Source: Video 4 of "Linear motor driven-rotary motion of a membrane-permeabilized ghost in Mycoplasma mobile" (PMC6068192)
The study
Mycoplasma mobile is a flask-shaped bacterium that glides on solid surfaces. The authors treat cells with the detergent Triton X-100 (0.013%) to make permeabilized "ghosts", supply ATP from outside, and study how the ghosts move on glass, either gliding or turning at a fixed position, and which parts of the gliding machinery are involved.

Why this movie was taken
It tests a monoclonal antibody, MAbR19, against Gli521, a surface protein thought to act as the "crank" of the gliding machinery. The antibody is introduced into the chamber; when is not stated. The legend gives 0.5 mg/ml, while the methods give about 5 µg/ml. The ATP concentration is not stated for this movie. Single-panel, unlabelled phase-contrast view; the ghosts are the small dark bodies on a grey background. The printed clock runs from 0.0 to 89.8, apparently seconds (450 frames, about 0.2 s apart). Scale bar (top left) 20 µm.

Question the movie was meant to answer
Does the antibody against Gli521 affect the movement of the ghosts or their attachment to the glass, and if so, how?

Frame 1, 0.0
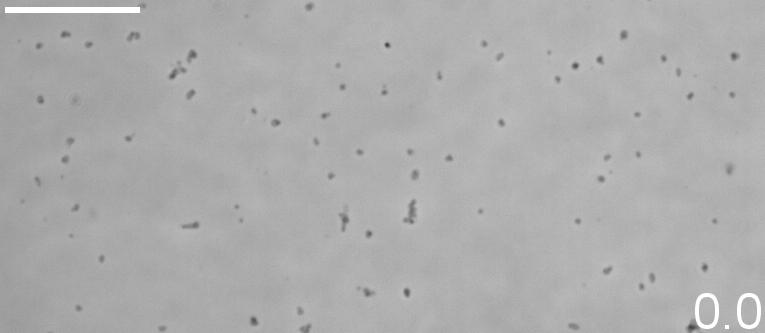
Mycoplasma mobile has no peptidoglycan wall, and it glides using surface proteins clustered at the neck of its flask-shaped cell. In the working model from other studies, the leg protein Gli349 catches sialylated oligosaccharides coating the glass, Gli521 acts as a crank that passes force to the leg, and Gli123 helps position both. ATP hydrolysis, probably by an internal motor related to F-type ATPase, drives repeated cycles of catch, pull and release. Triton permeabilization empties the cell of its own ATP, so a ghost moves only on ATP supplied from outside, with the machinery still anchored in its remaining envelope. MAbR19 tests the crank: blocking force transmission could halt ghosts that stay bound, whereas blocking leg binding or locking would show up as detachment. In intact cells, antibody against Gli521 is known to stop gliding without releasing cells.

Here, dozens of ghosts lie scattered over the glass, mostly single, about 1 µm bodies, with a few small clumps. Some are oval or drawn out, but the neck is not clearly resolved. Most share one focal plane, consistent with attachment; a few blurred ones probably sit higher or are loosely held. One frame cannot reveal which ghosts are gliding or turning, nor whether antibody has already arrived.

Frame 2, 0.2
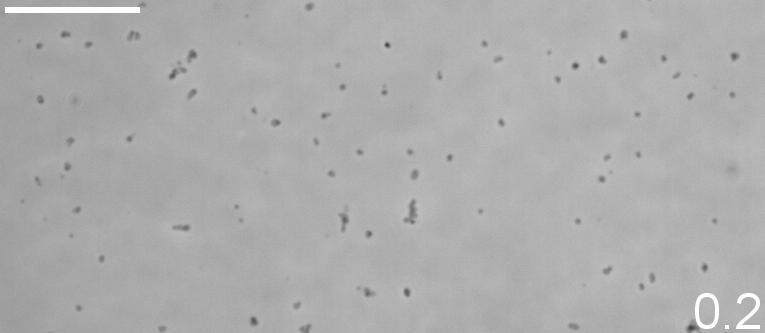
A minority of cells move while most hold their positions, so the gliding machinery is still producing force in at least some of them. A long, tapered cell advances about 1.4 µm narrow end first, as expected if legs around the neck pull it forward. Two compact ghosts, one at the left and one near the lower edge, each shift about 1 µm in different directions, so flow through the chamber cannot explain all three. These steps imply 5-7 µm/s, above the roughly 2-4 µm/s usual for intact cells, so the interval or scale may be imprecise; an unpermeabilized cell also can't be excluded.

A few other ghosts change orientation almost in place, which could be ATP-driven turning or passive rocking about a tether. One blurred body fades further and another disappears, probably unbound material drifting out of focus rather than antibody-induced release. Continued movement shows only that any antibody present has not yet stopped every cell.

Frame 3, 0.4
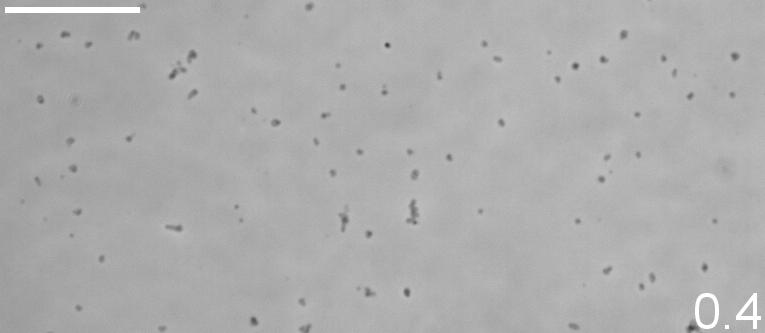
The same few cells keep gliding, so force is still passing from the motor through crank and leg to the glass in them. The tapered cell advances about another 1 µm, again narrow end first. The compact ghost at the left and the one near the lower edge each travel a further 0.8-0.9 µm, roughly opposite to the tapered cell. Repeated displacement of these cells among stationary neighbours favours active gliding over jitter. The steps imply about 4-5 µm/s, nearer the usual range than before.

Two ghosts near the upper right change orientation with little net travel; whether this is ATP-driven turning needs a longer record. Most others stay put, which could reflect lost machinery, poor coupling or antibody already bound. The out-of-focus body shifts about 1 µm and fades further, as expected of unbound material above the glass. No focused ghost visibly lets go, so there is no sign yet of antibody-induced arrest or release.

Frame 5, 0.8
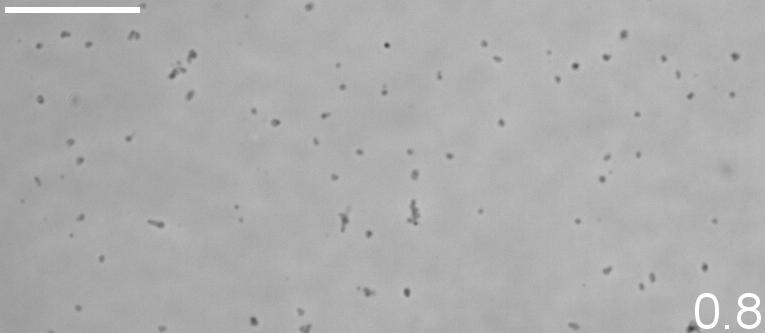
Several cells keep turning motor strokes into movement, but not all of it is travel. The tapered cell glides another 2.7 µm, narrow end first and without a pause, or about 6-7 µm/s; its speed has therefore not settled toward the usual range, as I suggested at 0.4. The compact ghost near the lower edge has instead gone round a ring about 1.3 µm wide and is back where it began 0.8 s ago, so its legs drive it about a fixed point. The left compact ghost, moving at about 4 µm/s, is also curving and has traced roughly half a circle. A third compact ghost, below the left one, advances about 1 µm in steady steps. The tapered cell's speed and shape would suit an intact cell, but neither proves it.

The upper-right ghost seen reorienting at 0.4 has kept turning in the same direction, which favours active strokes over rocking. Most others stay bound and still, and none visibly detaches, so neither arrest nor release by MAbR19 is evident. The blurred body sharpens briefly, then fades again, so it is probably bobbing above the glass by Brownian motion rather than steadily drifting away.

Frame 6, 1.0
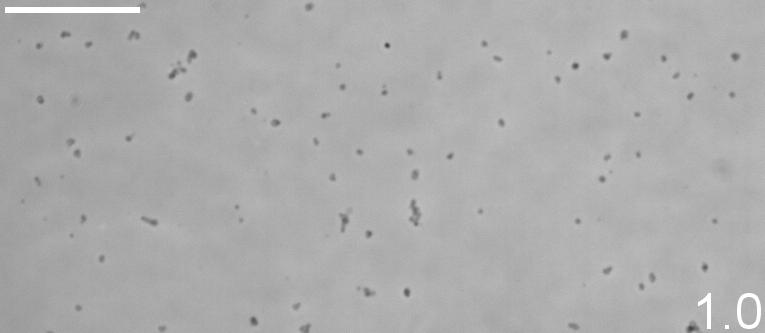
The machinery keeps cycling without interruption, and one second of record now separates gliding from turning. The tapered cell advances about 1.1 µm, again narrow end first. The left and lower-edge compact ghosts each cover about 1.0-1.2 µm, near 5-6 µm/s, but along curves: the lower-edge one has begun a second lap of its ring, and the left one has swung through about 230°. At upper right a ghost has turned about 90° in one direction since the start, and a small ghost left of centre has rotated through about 300° almost in place. Steady rotation in one sense favours ATP-driven strokes around a held point over Brownian rocking. Because compact cells now match the tapered one, its speed is weaker evidence than I suggested that it is intact; a common error in scale or timing could inflate all three.

The ghost below the left one moves only about 0.4 µm, perhaps with fewer productive legs or more drag from legs that remain bound. Among the ghosts at the lower right, position and orientation barely change, so they are attached but not visibly working; lost machinery or blocked cranks would look alike here. The blurred body spreads and fades, as expected of unbound material moving in depth. No focused ghost clearly releases.

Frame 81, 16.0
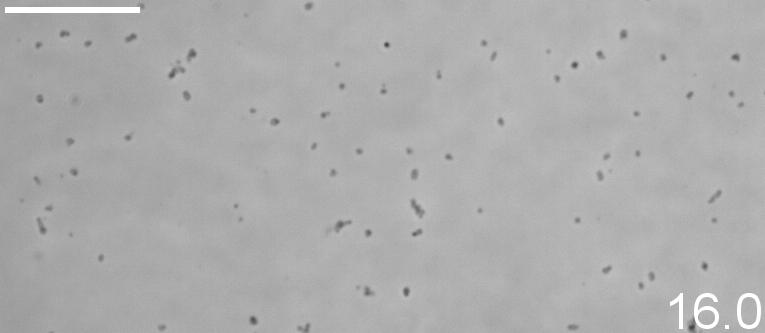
The cranks are passing force to the legs in a minority of ghosts, and over these 15 s most of that work appears as rotation about fixed sites. At left one ghost circles a ring about 2.6 µm wide at roughly 0.6 turns/s, one at upper right turns at about 0.3 turns/s, and a small one left of centre at nearly 1 turn/s. The central clump lost its lowest ghost at about 2.6 s, and that ghost has since spun almost in place at about 0.4 turns/s. The clump to its left revolves as one body at about 16°/s, so several ghosts may be pulling around a shared pivot. Each keeps its own sense of rotation over many laps, which Brownian rocking would not.

The blurred body of the opening landed at right at about 1.4 s, opened into two lobes and has been turning, so binding still works.

The tapered cell left the view at about 5 s. A similar one, perhaps the same, entered at lower left and covers about 6.5 µm in the final second, narrow end first; a small ghost at upper right glides at only about 2 µm/s. Near the lower-left edge a bound ghost let go at about 9.5 s and drifted out of focus, so some release occurs while others move freely. Most others stay bound where they were.

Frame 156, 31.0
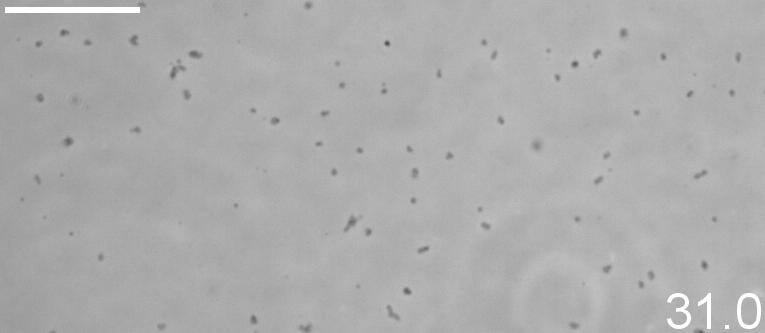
The machinery has slowed after fluid swept across the field. From about 18 to 25 s fast material streaks past and focus is lost for some seconds, as expected if new solution, probably the antibody, entered the chamber. Attached ghosts were not washed away, so the legs hold well.

Force output fell during and after this. The tapered cell dropped from about 6.5 to 2-3 µm/s before leaving at left at about 22 s, though it had also slowed near that edge earlier. The left circling ghost stopped beside a neighbour at about 21 s. The spinner below the central clump now turns at about 65°/s instead of 150, the upper-right one at about 45 instead of 106, the small one left of centre at half speed, and the left clump at less than half.

Not all activity declined. The central clump broke into separate ghosts, and one of them, now below the centre, glides almost 4 µm in the final second. A pair near the lower edge that had sat still set off when the flow began, crossed the edge and returned as an elongated body moving about 3 µm/s. A ghost at upper left, still until about 30 s, has begun to rotate. Slower rotation fits some cranks being blocked, but new solution could also have lowered ATP.

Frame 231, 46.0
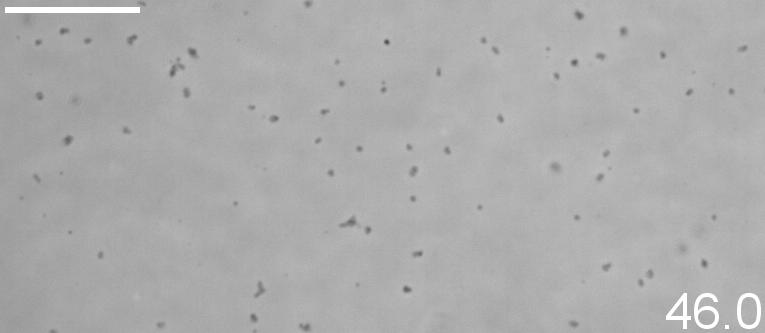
Force output is running down toward arrest. The elongated body near the lower edge glided in, covering about 15 µm at roughly 2.5 µm/s before stopping at about 41 s. The upper-right spinner and the small one left of centre have just about stopped, and the left clump came to rest at about 40 s after just over one full turn in all. The spinner below the central clump turned only about 30° in the final second. These graded slowdowns are what progressive loss of working cranks would produce.

The machinery is not fully stopped. The ghost at upper left that started at 30 s rotates about 70° in the final second, half its opening rate; one near the upper right edge began turning at about 32 s, and one at right swings unevenly. A body that entered across the upper edge at about 44.6 s moves while changing orientation, so loose attachment could contribute.

Two moving ghosts visibly let go. The glider from below the centre stalled at about 31.5 s and lifted out of focus at 34.4 s. The two-lobed body at right almost ceased turning at about 32 s, then came off and tumbled from 38.0 s, just after a drifting particle passed beside it. Most ghosts keep their sites, so lost force still outweighs lost binding if MAbR19 is acting.

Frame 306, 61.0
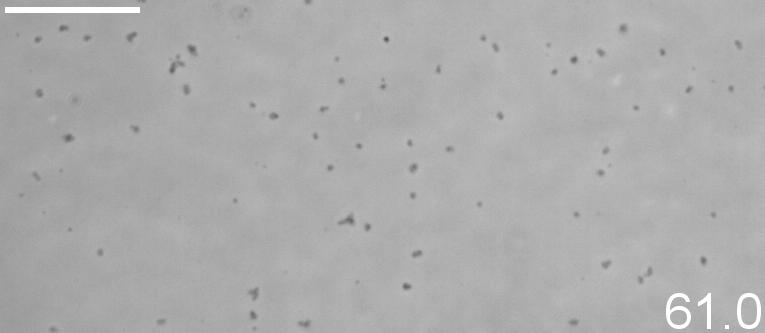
The surviving ghosts have now almost all stopped, yet they still hold the glass, the pattern expected if the crank no longer passes force while the legs stay bound. Through the final second I find no glider and no steady turning.

Force lasted into most of the interval in a few. The ghost at upper left wound down and halted at about 49 s after some five turns in all, and the spinner below the central clump was still by about 50 s. One at right turned unevenly until about 57 s. The last steady rotor, near the upper right edge, kept about 55°/s in one direction until about 59 s, then paused, so cranks in different ghosts failed at different times. The elongated body near the lower edge swung once at 47-50 s and then held still. Nearly all the rest share one shift of about 0.4 µm, which is drift of the view, not motility.

The body that came in across the upper edge left the same way at about 52 s, still in focus, so it does not count as a release. MAbR19 blocking Gli521 fits this arrest without release, but ATP depletion or rundown could also stop motion: ghosts deprived of ATP likewise stay bound (PMC4937208).

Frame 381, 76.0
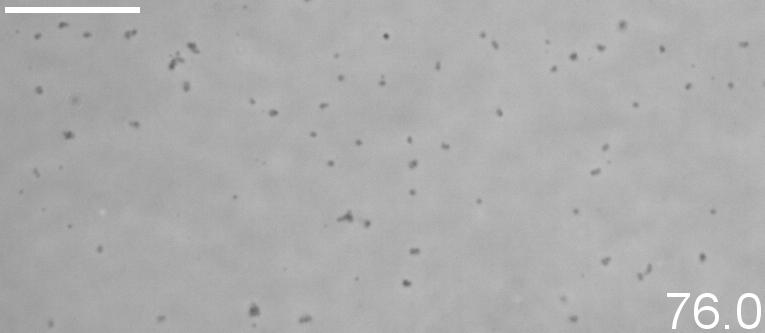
The surviving ghosts stay bound and now essentially motionless: most legs still grip the glass while little force reaches them. Nearly every ghost keeps its site, apart from a shared drift of about 0.5 µm. In the final second I find no glider or steady turning; one ghost right of centre only rocks in place.

The arrest was not complete at 61.0. The rotor near the upper right edge started again at about 63 s and turned through more than 200° in its old direction, more slowly, before stopping at about 73 s, so at least some of its cranks had only stalled. Near the lower edge the elongated body crept about 3 µm between 61 and 65 s and settled against its neighbour. It stayed in focus throughout, which favours residual gliding or dragging along the surface over letting go and rebinding.

No focused ghost is clearly lost, and the faint body arriving near the lower edge is probably unbound. Persistent binding strengthens the case for lost force rather than lost attachment, as expected if MAbR19 blocks the crank, but it still cannot exclude ATP depletion or rundown.

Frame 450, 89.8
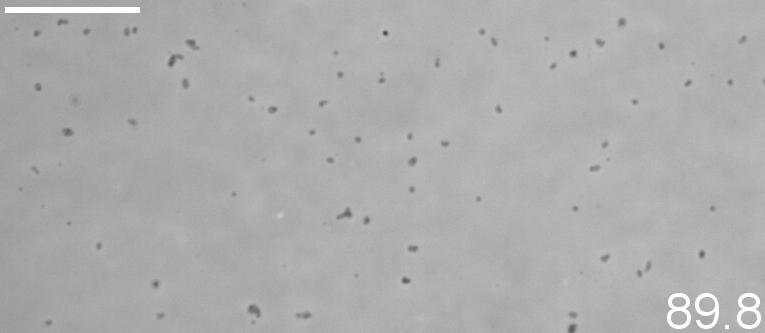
The arrest persists to the end of the movie: the legs keep the ghosts on the glass while the machinery produces no travel I can detect. Almost every ghost keeps its site and orientation, apart from another shared drift of about 0.5 µm, and even the rotor near the upper right edge that stopped last stays still. A few touching ghosts shift slightly against each other, and the ghost right of centre still swings back and forth without net rotation, as expected of Brownian motion about a loose tether.

The only large movements belong to newly arrived bodies, two of them near the lower edge. These jump irregularly and change focus within fractions of a second, so they are probably unbound or barely held.

No focused ghost visibly lets go. The sequence therefore fits MAbR19 jamming the Gli521 crank without releasing most bound ghosts, although without a control, ATP depletion or rundown remains possible.

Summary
*Mycoplasma mobile* moves when ATP-driven strokes pass through the Gli521 crank to Gli349 legs that catch, pull and release sialylated sugars on the glass. Permeabilized ghosts need added ATP. In the first 18 s a minority worked while most stayed bound and still. A few glided, one tapered and possibly intact cell at 6-7 µm/s, but the main behaviour was steady rotation about fixed sites, up to nearly 1 turn/s, each ghost keeping its own direction. From about 18 to 25 s fast material streaked across the field and focus was lost, probably as new solution entered. Rotors present beforehand slowed to about half or less by 31 s and stopped between about 40 and 50 s. A few ghosts started moving only during or after the flow, and the last rotor stopped at about 73 s. The kymograph, through a clump left of centre, shows the clump revolving just over one turn, slowing after the flow and resting by about 40 s; the later slope is drift of the view.

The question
Largely yes, with limits. Movement was lost while attachment remained: of 63 attachment sites occupied at 12-16 s, at least 55 were still occupied at the end. The 18 s before the flow serve as a baseline in the same field, and the decline follows the flow. This fits MAbR19 stopping force transmission through Gli521 without freeing most legs. Release was not absent: one ghost let go at lower left at about 9.5 s, before the flow, and two moving ones lifted off at 34.4 and 38.0 s. The flow is not labelled as the antibody, and no buffer-only control is shown. Diluted ATP or rundown could look similar, because ghosts deprived of ATP also stay bound (PMC4937208).

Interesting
1. Some still ghosts began to move only with or after the flow. One at upper left started at about 30 s and made some five turns before halting at about 49 s; one near the upper right edge began at about 32 s and made about four turns. Partial block could free a ghost held by opposing legs, and antibodies to the surface proteins can alter binding (PMC4937208), but fresh ATP could also do this. The starts are clear, the cause unknown. Buffer with the same ATP, with and without MAbR19, would separate these.

2. Rotors wound down over 20-30 s instead of stopping at once. Each cell carries about 450 machinery units (PMC8262943), so cranks may be lost one after another. Confidence is moderate, because falling ATP would also slow rotation gradually. Tracking single rotors through antibody doses at fixed ATP would test it.

3. Clumps behaved as assemblies. The one left of centre revolved as one body, and the central one shed a ghost at about 2.6 s that then spun alone, then broke up during the flow. Ghosts probably pull free by their own strokes, with flow helping later. The events are clear, the cause less so. Repeating with and without ATP, under matched flow, would test this.

